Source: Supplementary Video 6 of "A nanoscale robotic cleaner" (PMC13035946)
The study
The authors build sub-micrometre robots, each a transparent silica disc (about 0.92 µm across) with gold nanorods embedded in it. In water, an unfocused 980 nm laser (spot about 20 µm) drives them and its polarization is used to steer them. The authors test what the robots do among bacteria.

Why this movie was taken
It tests steering of a nanorobot loaded with bacteria. It has several examples and opens with a text card: one robot with a single rod-shaped Escherichia coli, intended path a "5". Other examples use several spherical Staphylococcus carnosus; the paper's intended paths are a rectangle and a "6". Camera images through a 100x oil objective, recorded at 30 fps (playback rate not stated); no fluorescent marker is mentioned. In the last frame, text gives speed in nm/s, an arrow symbol shows laser polarization, a coloured line appears to be the tracked path with a small blue circle at one end (colour code not stated), and the scale bar is 1 µm. No clock is visible in the first or last frame.

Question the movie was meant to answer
How does a nanorobot accompanied by bacteria move as the polarization is changed, and what happens to the bacteria?

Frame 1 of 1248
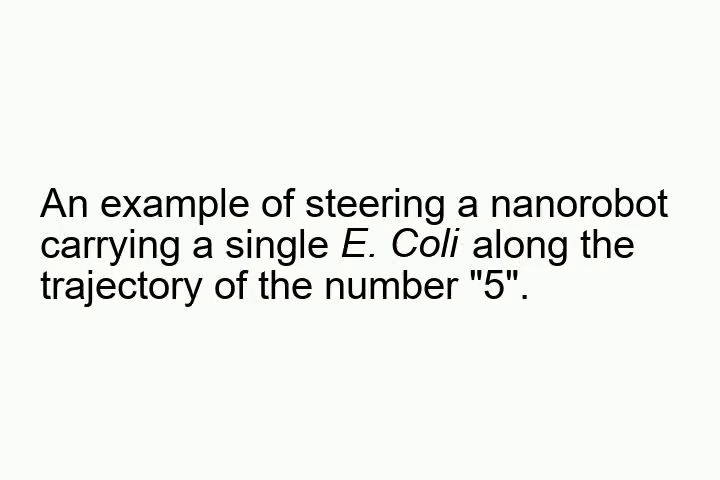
The system pairs one *Escherichia coli* cell with a light-driven robot smaller than itself. *E. coli* is a Gram-negative rod, typically about 2 µm long and somewhat under 1 µm wide, so beside a 0.92 µm silica disc it is a large cargo. At this scale viscosity overwhelms inertia: cell and disc move only while something pushes them, and Brownian motion constantly jostles and turns them. The robot's gold nanorods take momentum from the 980 nm beam, and the polarization is used to set its heading. Absorbing gold also warms the nearby water, so heat-driven flow or thermophoresis probably helps hold the cell close, though adhesion or simple hydrodynamic entrainment could do so too. Motile *E. coli* swim at roughly 20-30 µm/s in other work; whether this cell has working flagella is not stated.

The experiment asks whether the robot can still be steered with the added drag of a bacterium, and whether the cell follows through turns, slips off, or swims away. Heating could also harm it, but without a viability marker, motion alone will not show whether it lives.

No cell or robot is in view yet: the frame is a title card announcing one *E. coli* carried along a "5". "Carrying" is therefore still the authors' claim, to be tested by whether the two move together.

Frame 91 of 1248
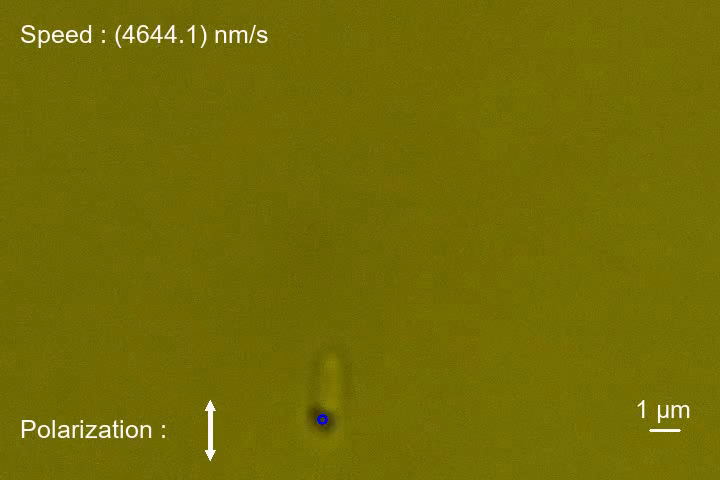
The *E. coli* cell and the robot begin as a pair joined end to end, with the robot at one pole of the bacterium. The rod is about 2 µm long, normal for this species, and shows no visible constriction that would suggest division. The dark, roughly 0.9 µm body at its pole matches the disc and carries the tracking circle, so the track probably follows the robot rather than the cell.

The cell's long axis lies nearly parallel to the polarization. The robot may have turned its cargo to trail or lead along its heading, but one view cannot rule out chance. Polar contact would also give the cell's drag a long lever arm when the robot turns.

The displayed 4.6 µm/s is well below typical *E. coli* swimming speed. If it comes from successive 30 fps frames, Brownian jitter could contribute much of it. With no path drawn yet, joint transport is still unproven, as is whether adhesion or flow holds the pair.

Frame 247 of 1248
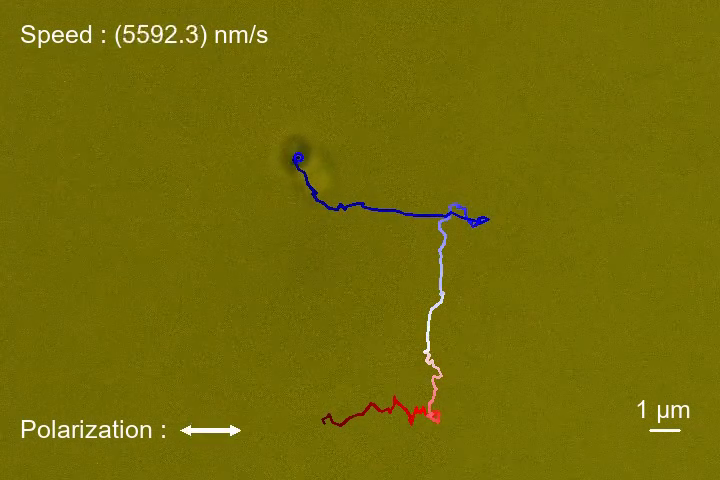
The robot carries the *E. coli* through the first strokes of the "5", and the two stay together through every turn, so joint transport is now supported. The pair advances roughly 4 µm sideways, 7 µm up and 5 µm back, then starts up again. Each main run is roughly perpendicular to the linear polarization, so my earlier guess that the heading lies along it was wrong. Circular polarization appears at each corner, and its handedness matches the turn: counterclockwise from sideways to up, clockwise from back to up. At the second corner a longer clockwise spell of about half a second takes the heading from up through sideways to the opposite side, a three-quarter turn that draws a 1 µm excursion. Circular light therefore probably spins the robot, and its duration helps choose the final heading.

The cell does not spin with it. It trails on the first run, is pushed ahead early on the second, then swings behind and stays there, holding nearly the same side during the three-quarter turn. That suggests a pivoting polar contact or flow-based capture, with drag favouring the towed position. Its changing apparent length probably reflects tilt out of focus. Headings following polarization argue against flagella dominating, but say nothing about viability.

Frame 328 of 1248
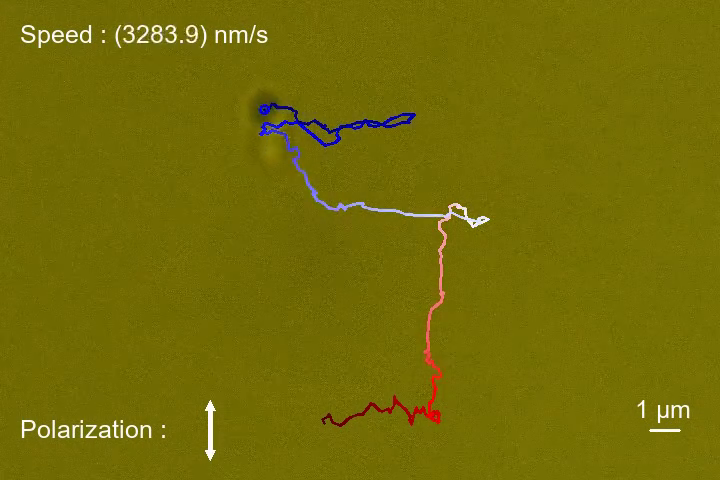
The robot finishes the "5" with the *E. coli* still attached, then hauls it back along the top bar. The upward stroke ends with about 1.5 µm of travel that slants strongly sideways, before a brief clockwise circular pulse appears at the corner. With the polarization vertical, the pair then turns clockwise and runs about 5 µm along the top bar, reverses and retraces it. Both runs are again roughly perpendicular to the polarization axis, which therefore fixes the line of travel but not its sense. The handedness fits the first turn, and a second brief clockwise pulse accompanies the reversal, so it probably turned the robot around; rotational diffusion or the cell's drag are alternatives.

The cell swings behind the robot for the outward run, but after the reversal it reaches only a sideways position, turning the opposite way to the pulse. This fits a pivoting contact whose cargo lags the turn, and the cell does not appear to drive the reversal.

Displayed speeds (3.3-11.5 µm/s) exceed net progress of roughly 3-6 µm/s if playback is real time, so jitter and tracking steps probably inflate them. Viability remains untested.

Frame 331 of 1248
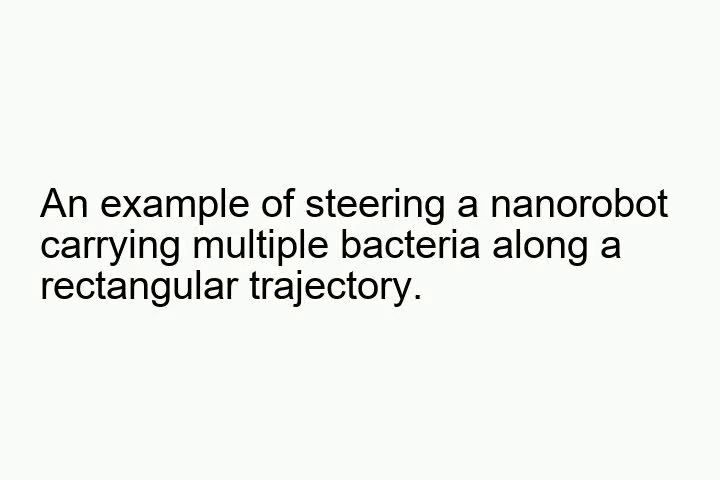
The system now changes cargo, from one rod to several bacteria on one robot. The *E. coli* example ends with the cell still beside its robot and no release shown, so whether that hold is reversible stays open.

The new card does not name the species; the background gives *Staphylococcus carnosus*, a Gram-positive coccus typically 0.5-1 µm across. Staphylococci lack flagella, so swimming cannot explain any joint travel, a cleaner test than with *E. coli*. They divide in successive perpendicular planes and often stay in pairs or clusters, so "multiple bacteria" could mean one clump or cells captured separately. A sphere also has no long axis to act as a lever, but a group should add drag and could pull the robot off course if held on one side.

Cells that shift independently around the robot would favour flow or thermal capture; fixed positions would favour adhesion. No cells are visible yet, so the rectangular path remains the authors' claim.

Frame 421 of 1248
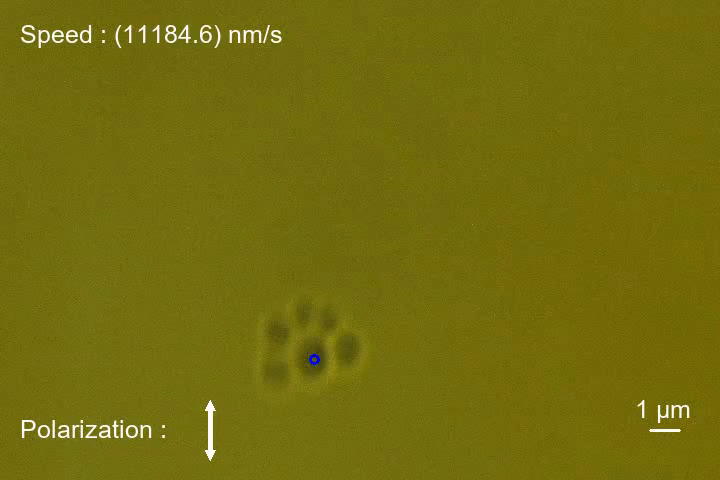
The robot starts its second run inside a loose group of about five round cells, consistent with *S. carnosus*. They form an open arc over one side and both flanks of the robot, the darkest body and the one being tracked.

The cocci do not look glued to the disc: their centres lie about 1.2-1.6 µm from the robot's, whereas contact should put them near 0.9 µm, and most also stand apart from one another. That favours capture at a distance, probably by heat-driven flow or thermophoresis around the absorbing gold, over adhesion of every cell. Only the two smaller, fainter cells sit close enough to be a pair left from division, though they may just be out of focus.

With vertical polarization, the *E. coli* runs predict sideways travel. No path is drawn yet, so the displayed 11.2 µm/s may be mostly jitter, and whether the cocci travel with the robot is untested.

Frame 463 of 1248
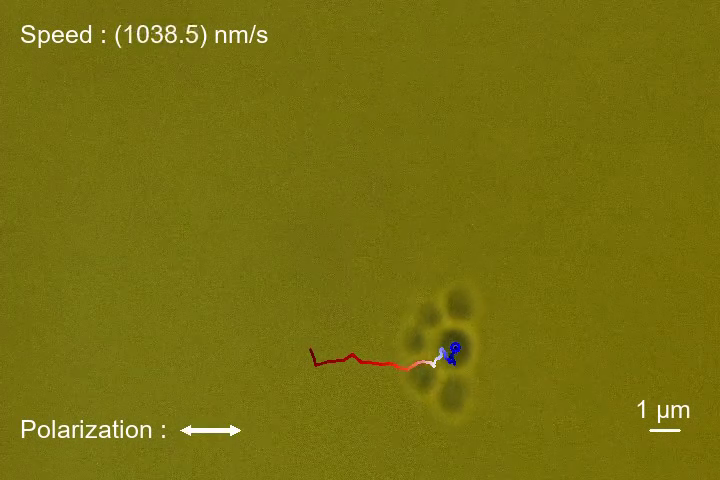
The robot carries all five cocci along the first side of the rectangle, about 4.5 µm sideways. Since staphylococci have no flagella, the robot's drive must be moving them. With vertical polarization, the travel is again perpendicular, as the *E. coli* runs predicted. The first 3.5 µm pass quickly, at about 7 µm/s if playback is real time, close to the displayed 6-7 µm/s, so I was too ready to dismiss such speeds as jitter. Progress then nearly stalls near 1 µm/s, for no reason the movie shows, until a brief counterclockwise circular pulse precedes the switch to horizontal polarization.

The arc of cells turns about 70° counterclockwise. Less than a third comes during the fast run and about 25° in the fifth of a second around the pulse, so drag from fast travel cannot be the main cause. Much of the turn comes before the pulse, so spinning of the robot by circular light cannot explain it all either; slow drift, residual drag and Brownian turning may add. The cocci keep their order, and now trail as a crescent.

They lie about 1.3-1.6 µm from the robot centre to centre, still beyond simple side-by-side contact. That favours a shared flow or thermal trap, though contacts hidden in depth could also hold them.

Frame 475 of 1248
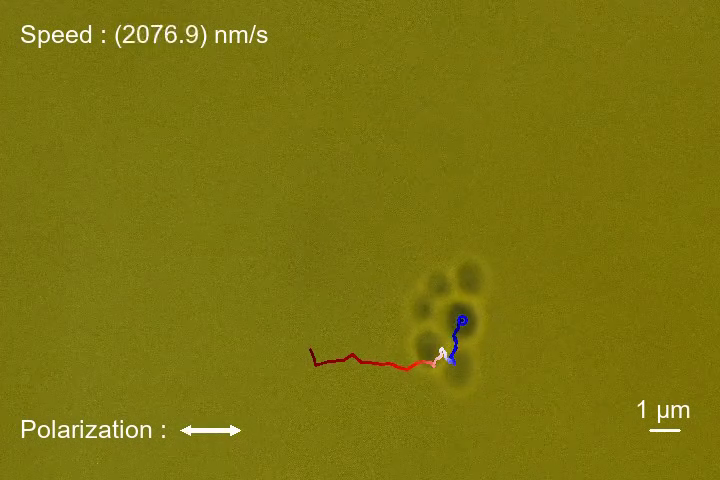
The robot has begun the second side of the rectangle and takes all five cocci with it, again perpendicular to the polarization. With the polarization horizontal, it climbs about 0.9 µm during this interval and about 1.3 µm since the corner. That is roughly 2 µm/s if playback is real time, in uneven steps, much slower than the fast part of the first side. The cargo is unchanged, so its drag alone cannot explain the slowdown. The robot may not yet be fully aligned, or it may sit in weaker light. The turn from sideways to up follows the counterclockwise pulse in the same sense, as in the *E. coli* run.

The cocci keep their order and spacing, turning by less than about 10°. One now rides ahead of the robot, three along its flank and one behind, so the trailing crescent I described was only relative to the old heading. The earlier 70° turn is close to the 90° change in heading, but most of it came before the heading changed, so it does not show that the cells turned with the robot. A stable, lopsided arc does show that the cocci are not rearranging freely among themselves; contacts between cells, an asymmetric trap or simply the short interval could explain that.

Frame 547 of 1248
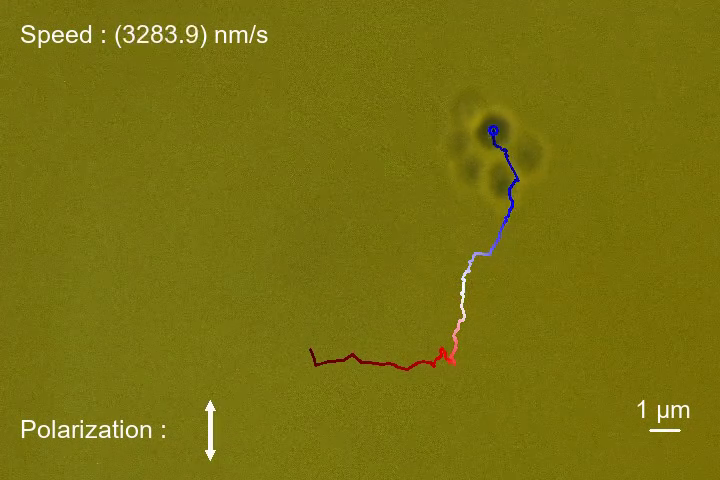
The robot completes most or all of the rectangle's second side, climbing about 6 µm with all five cocci still aboard. Its heading wanders 25-30° either side of the perpendicular, so horizontal polarization guides the loaded robot only loosely. Progress is about 2.6 µm/s if playback is real time, varying from roughly 4 to below 2 µm/s. A brief counterclockwise circular pulse ends the side, and the polarization has just turned vertical. If handedness sets the turn, the robot should now go from up to sideways opposite to its first run.

The arc of cocci rotates a further 55-60° counterclockwise, gradually and in unchanged order, while the polarization stays horizontal almost throughout. It moves from the robot's flank toward its rear, the direction in which drag on a one-sided load would turn it. The heading makes no matching lasting turn, so the cocci probably slip around the robot as a group rather than being fixed to it.

The cells on the leading side fade by the end while the robot stays dark, probably because they have shifted out of focus; this alone is not evidence of lysis.

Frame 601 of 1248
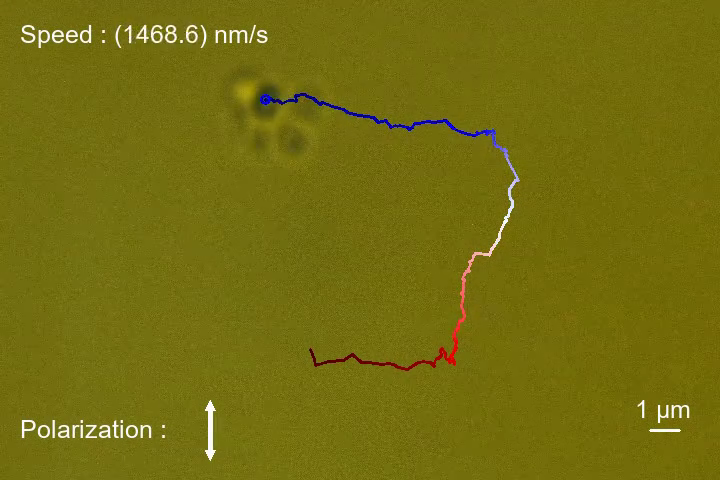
The robot takes the visible cocci along the rectangle's third side, opposite to its first run although the polarization is vertical in both. Linear polarization again fixes the line of travel but not its sense; the sense follows the counterclockwise pulse at the last corner, which fits a quarter turn from up to this side. The robot covers about 7.6 µm, ending some 1.6 µm beyond its starting point sideways. It drifts only about 8° off the perpendicular, so the loaded robot steers better here than on the second side. Average progress is about 4 µm/s if playback is real time, with faster and slower stretches.

The arc of cocci turns about 25° counterclockwise, but rocks back partway before turning again. The net turn is toward the rear, as drag on a one-sided load predicts; the rocking suggests Brownian rotation or uneven drive adds to it. Spacing and order barely change, so the cocci move as a unit.

Three cells remain clear, while the two on the leading side are too defocused to confirm individually. No cell is seen to detach, but full retention of all five is now less certain.

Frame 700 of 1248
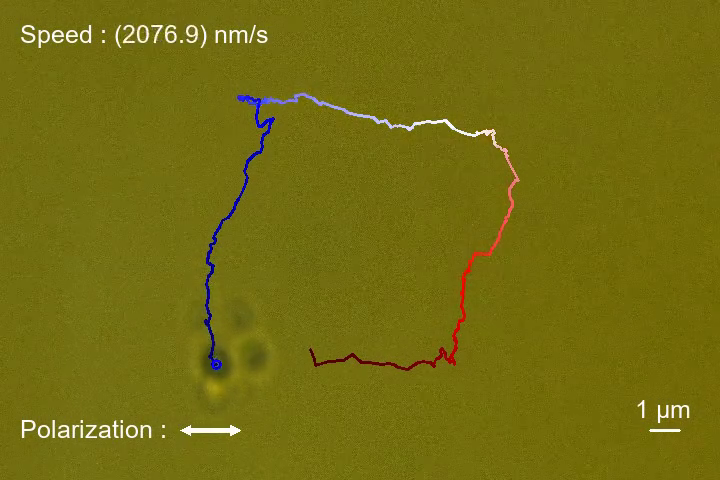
The robot carries the cocci down the rectangle's fourth side, nearly 9 µm. Horizontal polarization drove it up earlier and now drives it down, so the axis alone does not set the sense. A brief counterclockwise circular pulse at the corner does fit: a quarter turn from the third side's heading points the robot down, and it moves that way at once. Before the pulse it overruns the corner by about 0.9 µm, jitters and backtracks under vertical light; after it, the robot starts down about 25° off the perpendicular before straightening. Progress falls from roughly 5 to 3 µm/s if playback is real time. It is now level with its start but still about 3 µm short sideways, so the rectangle is not closed.

The visible cocci swing clockwise slightly during the jitter and hardly turn as the heading changes. They then move about 80° counterclockwise over the next second or so of travel, settling behind and beside the robot. The robot therefore seems to turn first while the load slips and follows, as drag on a loosely held, one-sided load predicts. Three cells keep their order; defocus leaves the others uncertain, and no detachment is seen.

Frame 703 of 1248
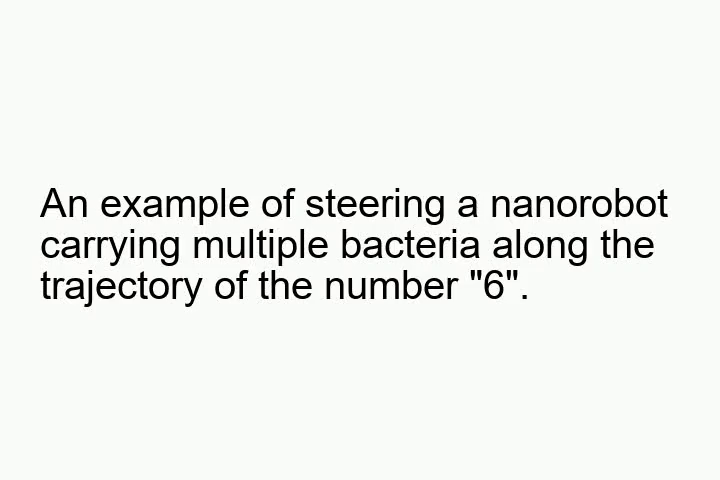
The rectangle run ends with the robot still holding its visible cocci and about 3 µm short of where it started, so the fourth corner and any closing stroke are not shown. No cell is released or swims off, which leaves open whether the hold is reversible, and nothing here tests whether the bacteria survived the light and heat.

The movie now turns to a third loaded robot, announced as carrying multiple bacteria along a "6". The background gives *S. carnosus* again, so cells without flagella should once more be passive cargo. A different group is a useful repeat: if drag turns a one-sided load, the cells should swing behind the robot after each change of heading, whereas an evenly surrounded robot should turn its load less. Cells that swap places would favour a flow or thermal trap; a fixed order would fit contact or a rigid cluster. No cells are in view yet.

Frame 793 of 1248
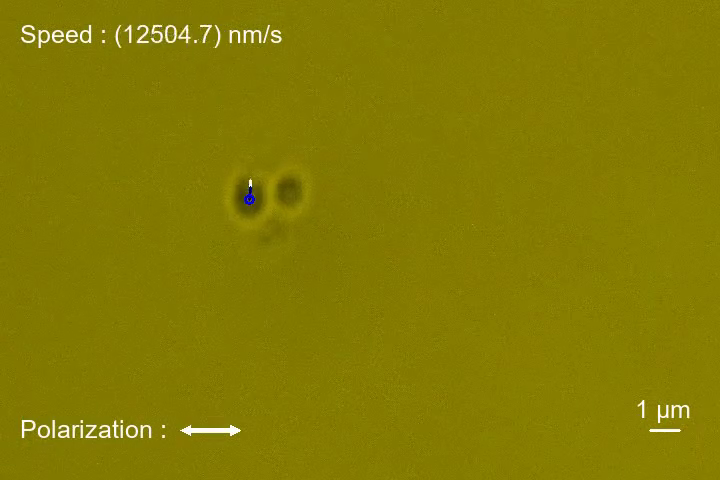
The robot begins the "6" with a small, one-sided load: one clear round cell, about 0.9 µm across and consistent with *S. carnosus*, beside it, plus one or two much fainter bodies diagonally ahead. The faint bodies are probably cocci at another depth, so "multiple bacteria" rests on cells that cannot yet be counted.

The clear coccus lies about 1.3 µm from the robot centre to centre, near the spacing in the rectangle run and again wider than direct contact predicts. Any difference in depth would only lengthen that distance. A similar spacing with a different load favours flow or thermal capture, though an unseen linker or cell could bridge the gap.

With horizontal polarization, the short track suggests about 0.6 µm of downward travel, perpendicular as before. The displayed 12.5 µm/s would need only a 0.4 µm step between 30 fps frames, so jitter could contribute. If drag turns the load, the coccus should swing counterclockwise, up behind the descending robot; joint transport is not yet shown.

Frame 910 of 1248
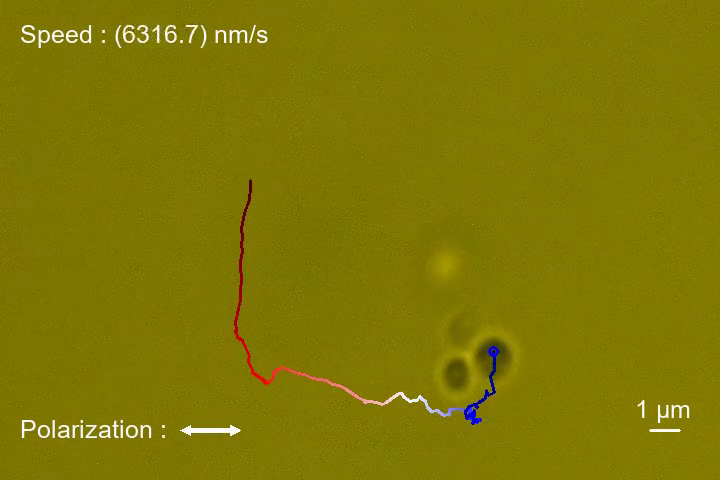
The robot draws the first bends of the "6" and keeps its load through both corners. It runs down, sideways, then up, each leg roughly perpendicular to the linear polarization. Counterclockwise circular light appears at both corners, about half a second at the first and a brief pulse at the second, and both turns are counterclockwise, so handedness again fits the direction of turn. If playback is real time, progress falls from over 7 µm/s on the descent to about 4.5, then near 1 during a jittery stall before the second corner, and restarts upward near 4 µm/s.

The clear coccus swings counterclockwise from the robot's flank to directly behind it during the descent, as drag predicted. It then follows the new headings with a delay, turning about 200° in all. Roughly 20° comes during the stall, under steady linear light, so neither drag nor circular light can be the only cause; Brownian turning probably adds.

The faint body follows the same arc, usually 50-70° from the clear one, so it is probably a second passenger coccus. Fixed order and similar spacing show that the load moves as a group. A defocused bright spot nearby appears late; both passengers remain, so it is no evidence of release.

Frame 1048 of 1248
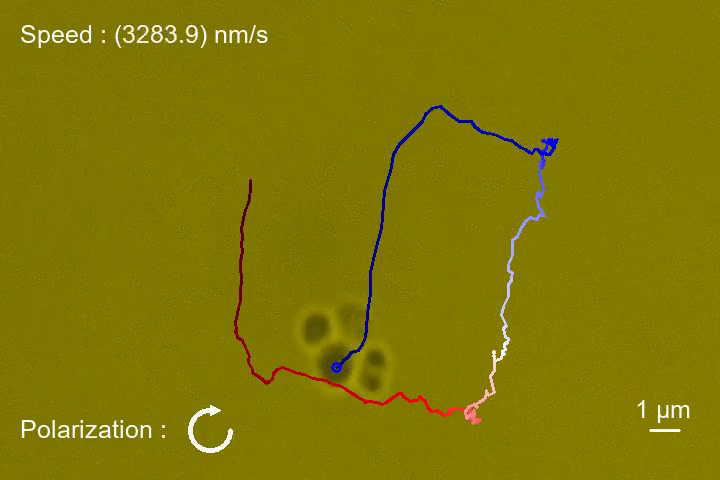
The robot gathers new cargo on the move. The nearby bright spot comes into focus as a free, two-lobed body about 1.3 µm long, probably a *S. carnosus* pair left from division. It wanders slowly, and the robot first passes about 2.5 µm away without taking it. When the robot later descends straight toward it, the pair is driven ahead while the robot is still 2-3.5 µm behind, moving about 1.7 µm in a fifth of a second. The robot catches up, and by the end the pair rides on its flank, some 4 µm on. Diffusion is too slow for this, and attraction to the robot would have drawn the pair the other way at first. Fluid pushed ahead of the robot, or a brief bulk flow moving both, fits better; heat-driven trapping or sticky contact could then hold it.

The robot climbs at about 3 µm/s, stalls, runs sideways, then surges to about 20 µm/s on the descent, so drag did not set the earlier slow pace. It slows below 4 µm/s soon after the pair joins. Both original cocci keep their order and swing about 270° counterclockwise. Counterclockwise circular light precedes the turns from up to sideways and from sideways to down, and clockwise light begins the opposite bend, suggesting that handedness steers the turn.

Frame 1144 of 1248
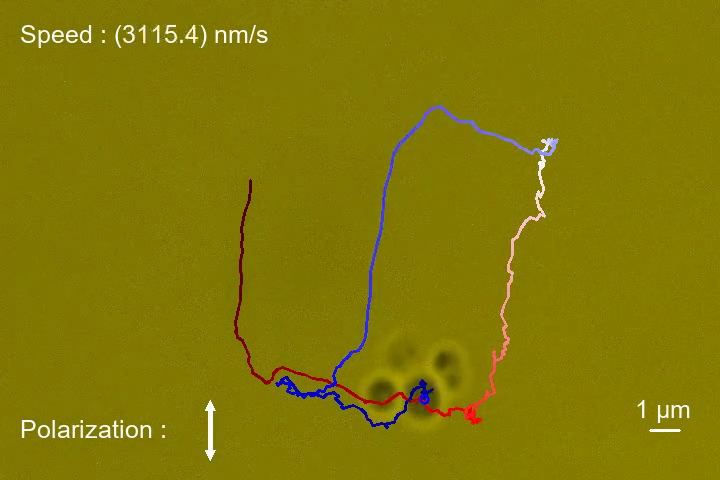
The robot closes the loop of the "6" and keeps its enlarged load, including the recently captured pair. It runs about 2 µm one way under vertical polarization, reverses near a clockwise circular pulse, then travels nearly 5 µm back across its earlier track before jittering almost in place. The polarization is vertical for most of both runs, so again it does not set the sense. If playback is real time, net return speed is about 3 µm/s, with a detour up to roughly 45° off the perpendicular.

The clear coccus turns about 20° clockwise on the first run, then roughly 95° counterclockwise after the reversal and rocks partly back. Both main turns bring it toward the rear, so drag fits better than rotation following the pulse's handedness.

The pair fades near the reversal, then reappears in the same order, so it probably left focus rather than detached. The clear coccus meanwhile separates to about 1.9 µm from the robot, then returns to 1.4. That suggests a compliant trap, though tilt in depth could mimic it.

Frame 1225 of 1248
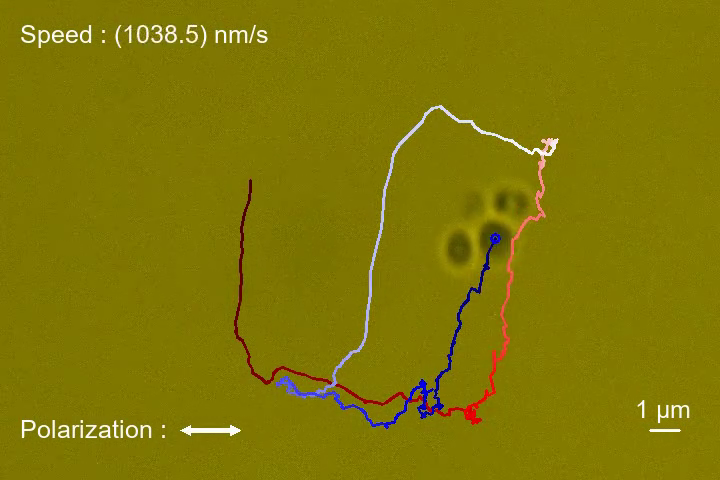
The robot climbs back inside the finished loop of the "6" with all its visible passengers. After jittering and dipping under counterclockwise circular polarization, it rises about 5.7 µm under horizontal polarization, roughly 20° off the perpendicular and near 3 µm/s if playback is real time. The turn from sideways to up is also counterclockwise, further support for steering by handedness.

The cargo does not turn to match. The heading changes by about 90°, yet the clear coccus swings only some 25-30° counterclockwise, with rocking, and the captured pair and faint coccus stay ahead of the robot throughout. My explanation that drag brings the load to the rear is therefore incomplete; cells spread around the front may balance the torque. If the robot itself turned, the cells must have slipped around it, which favours a non-rigid trap. The clear coccus also draws in from about 1.4 to 1.2 µm.

Displayed speeds fit single-pixel tracking steps, so individual values say little about propulsion.

